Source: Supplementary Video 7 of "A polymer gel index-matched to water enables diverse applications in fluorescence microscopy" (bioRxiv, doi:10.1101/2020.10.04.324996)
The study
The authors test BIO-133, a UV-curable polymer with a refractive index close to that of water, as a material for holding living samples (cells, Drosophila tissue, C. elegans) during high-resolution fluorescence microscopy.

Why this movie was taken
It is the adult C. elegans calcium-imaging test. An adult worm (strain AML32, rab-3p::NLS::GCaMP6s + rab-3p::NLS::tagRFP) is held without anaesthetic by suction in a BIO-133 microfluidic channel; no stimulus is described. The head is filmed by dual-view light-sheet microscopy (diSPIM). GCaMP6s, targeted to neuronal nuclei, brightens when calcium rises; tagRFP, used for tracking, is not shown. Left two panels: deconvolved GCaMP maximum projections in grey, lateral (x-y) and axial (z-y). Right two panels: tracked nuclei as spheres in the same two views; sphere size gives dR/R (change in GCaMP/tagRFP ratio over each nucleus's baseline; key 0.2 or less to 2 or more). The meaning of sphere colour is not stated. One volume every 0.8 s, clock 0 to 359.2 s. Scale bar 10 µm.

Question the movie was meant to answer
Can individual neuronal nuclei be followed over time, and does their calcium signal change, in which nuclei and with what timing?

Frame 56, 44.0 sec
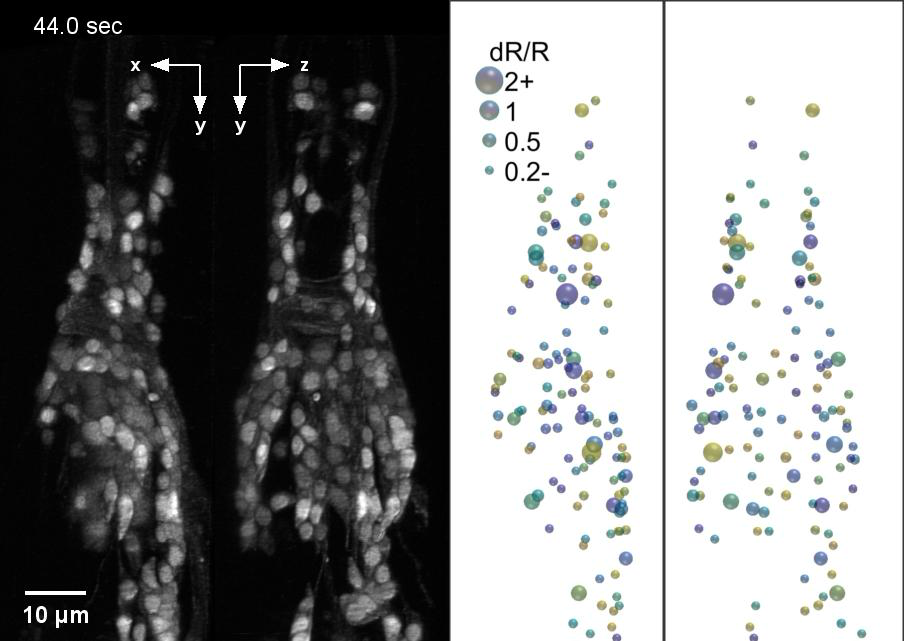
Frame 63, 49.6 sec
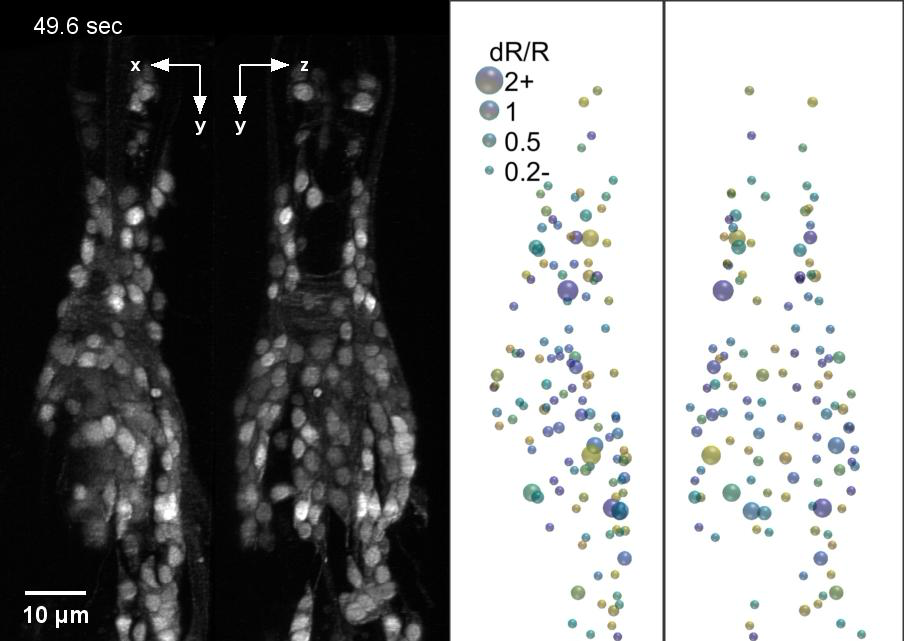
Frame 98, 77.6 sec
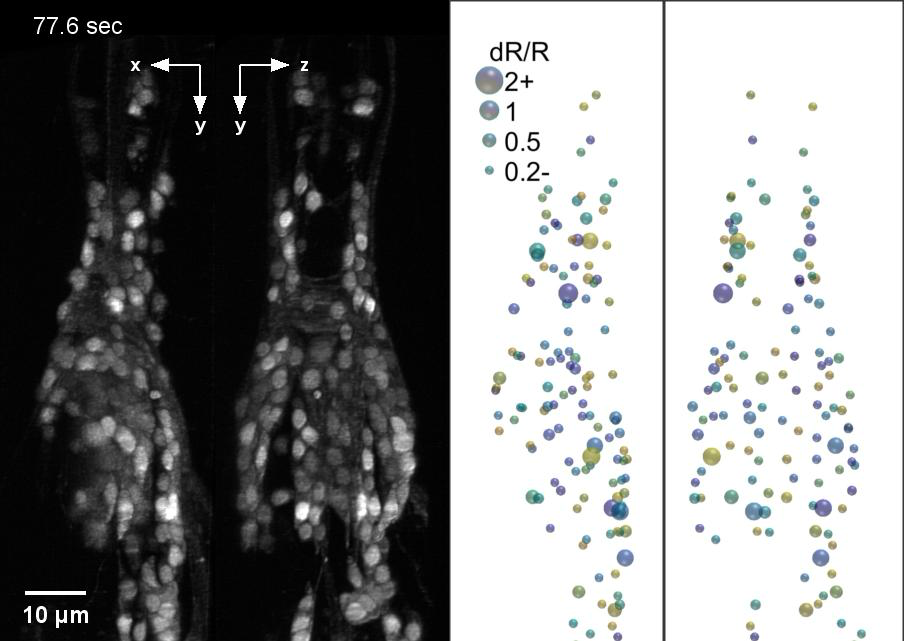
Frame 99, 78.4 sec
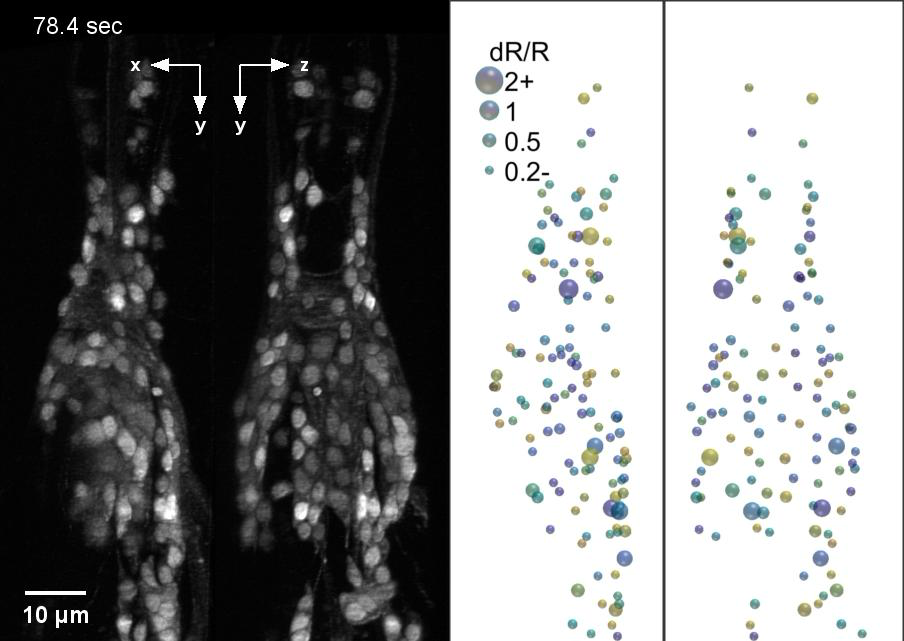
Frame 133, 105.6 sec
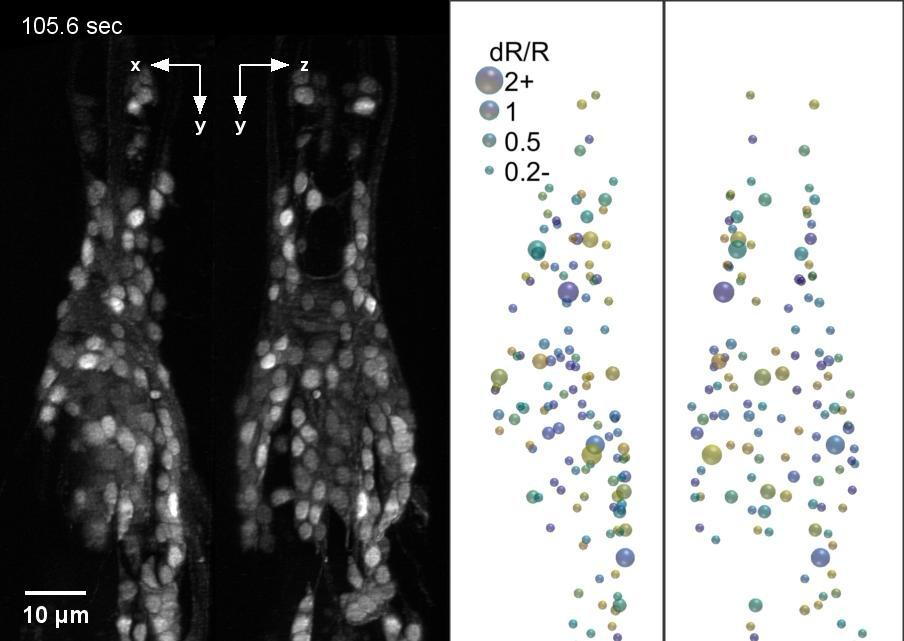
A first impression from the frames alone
Different nerve-ring bundles may light up at different network switches. Frames: at about 41-44 s the brighter fibres lie in the front to middle part of the ring. At 297.6 s a sharp band at the back of the ring lights up, with a process running rearward on one flank and along the ventral side, and this fades by 300.8 s while nuclei keep brightening. The notes record ring flashes as one phenomenon. Inference: bundle-specific brightening is hard to get from whole-head deformation, and could report which neurons are active, with a neurite signal ahead of the nuclear one. Leaked cytosolic GCaMP would then carry fast information normally discarded in nuclear imaging.

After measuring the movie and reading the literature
Two nerve-ring fibre bundles flash at activity switches
In one worm whose calcium sensor is meant to sit only in nerve-cell nuclei, one bundle of fibres in the brain's nerve ring flashed six times, five of them as the slow rhythm in the nuclei changed phase, and in two of the six a second bundle with a process running backwards lit up as well, seconds before large nuclear signals.

Said first: this is one worm, seen in projection, and the decisive control, the red channel in the nerve ring, is not in the movie. The cells are not identified.

The calcium sensor is addressed to neuronal nuclei, yet faint fibres are visible in the nerve ring. The first reader proposed that different bundles light up at different moments. After correcting local head movement that holds, with changes.

A front, dorsal arc flashed six times, at about 40, 115, 187, 243, 295 and 342 s. It brightened by 64-106% in five and 33% in the last, and fell by half within 4 s in five of six. Masks drawn from two flashes and measured on the others gave 30-99% in both projections, against at most 18% at other times. A second pattern, a back band with a flank process, appeared in two of six. Drawn from the 342 s event, it rose 74% (ring) and 94% (flank) at 297 s. At the first four flashes the ring part rose 7-22%, two of these above the 12% non-event maximum, so it was weak rather than silent; the flank stayed at 4-9%. At 297 s the front arc fired too: the second bundle is added, not substituted, and it outlasts 300.8 s.

Movement is the main worry. Four of six flashes came during fairly strong head movement, but two, including the largest, came at the 38th and 23rd percentile, and seventeen of the twenty fastest movements gave no flash. Artefact is unlikely, not excluded.

In five of six flashes the nucleus placed at #27 began to fall and #15/#79 to rise; 295 s is the exception. Only 0.7% of circular shifts of the flash times did as well. This is timing, not cause. In both two-bundle events the back band and flank reached half-height before all four nuclear regions measured, by about 2-13 s and 2-7 s. That neurites and nuclei belong to the same cells is untested. No nucleus in the z-y field shares the arc's fast course; with slow kinetics allowed, ventral midline spots fit best, a lead from a wide search.

The paper measures nuclei only; Fig. 3f-g plots the late nuclear switch without comment, and the supplement holds no ring data. Local ring-axon calcium is known for RIS and RIA. What remains new is reading two bundles from a nuclear strain. The larval movie cannot resolve the ring. The original two-colour volumes would settle it.

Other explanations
1. Deformation or projection artefact (0.07). For: 4 of 6 flashes come at the 77th-94th percentile of movement. Against: 2 of 6 at the 38th and 23rd, one of them the largest; 17 of 20 fastest movements give none; held-out maps repeat. The decisive test, tagRFP in the ring, is unavailable.
2. One global ring flash (0.03). Against: B ring +7 to +22% in four events where A is +54 to +99%, then +74%.
3. A and B are compartments of the same neurons rather than different cells (0.25). For: RIS and RIA show compartmentalised ring signals. Not excluded.
4. A is a defecation-cycle neuron such as AVL (0.1). For: intervals 75.6, 71.7, 56.1, 52.4, 46.1 s, brief events; AVL fires along its whole axon. Against: strongest in the dorsal ring; the ventral path failed the held-out test. Not excluded, as the gut is not seen.
5. Light from bright nuclei (0.03). Against: neurites rise first and the maps are thin.
6. The lead reflects different cells, or late recruitment of nuclei, not slow nuclear kinetics (0.4). For: nuclear half-rises spread over 10 s; one region 5.5% clipped. Against: 4 of 4 regions later in 2 of 2 events.

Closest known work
Nearest: PMC6736843 (opened), calcium in the nerve-ring process of RIS tied to locomotion stop, its branch to reversals. Same: brief ring-neurite signals at transitions. Differs: one labelled cell, moving worms.
PMC6325537 (opened): local calcium in dorsal and ventral ring segments of the RIA axon with head bends. Same: local ring calcium. Differs: one cell.
PMC9120479 (opened): AVL spikes along its axon each defecation cycle; basis of rival 4.
PMC13661047 (opened): trapped worms with a nuclear sensor; anti-correlated AVA/RME and SMDD/SMDV clusters. Passages read give no neurite data.
PMC5436637 (opened): origin of AML32; only signals near nuclei are measured.
What is left as new: reading two ring bundles from a nuclear-targeted pan-neuronal strain, timed against the nuclear rhythm, in one worm. Ten searches found no such report; closed-access work was not searchable.

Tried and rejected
Rigid registration alone left band shifts in the ring, so local registration was added. Candidate flashes at 79, 206 and 265 s matched neither class. Nucleus #9 looked like a match for A in Fig. 3g, but its pixel trace peaks at other times. A ventral descending path for A failed held out (-0 to +12%, null maximum 10%). A midline process was weak (+12 to +25%; null maximum 14%; 1 of 6 below it). A dorsal posterior streak passed (+45 to +123%) but is dim, slower and near the head's edge, so it is not used. My earlier statement that no nucleus could match A is narrowed: none shares its fast course, slow-kernel candidates exist.

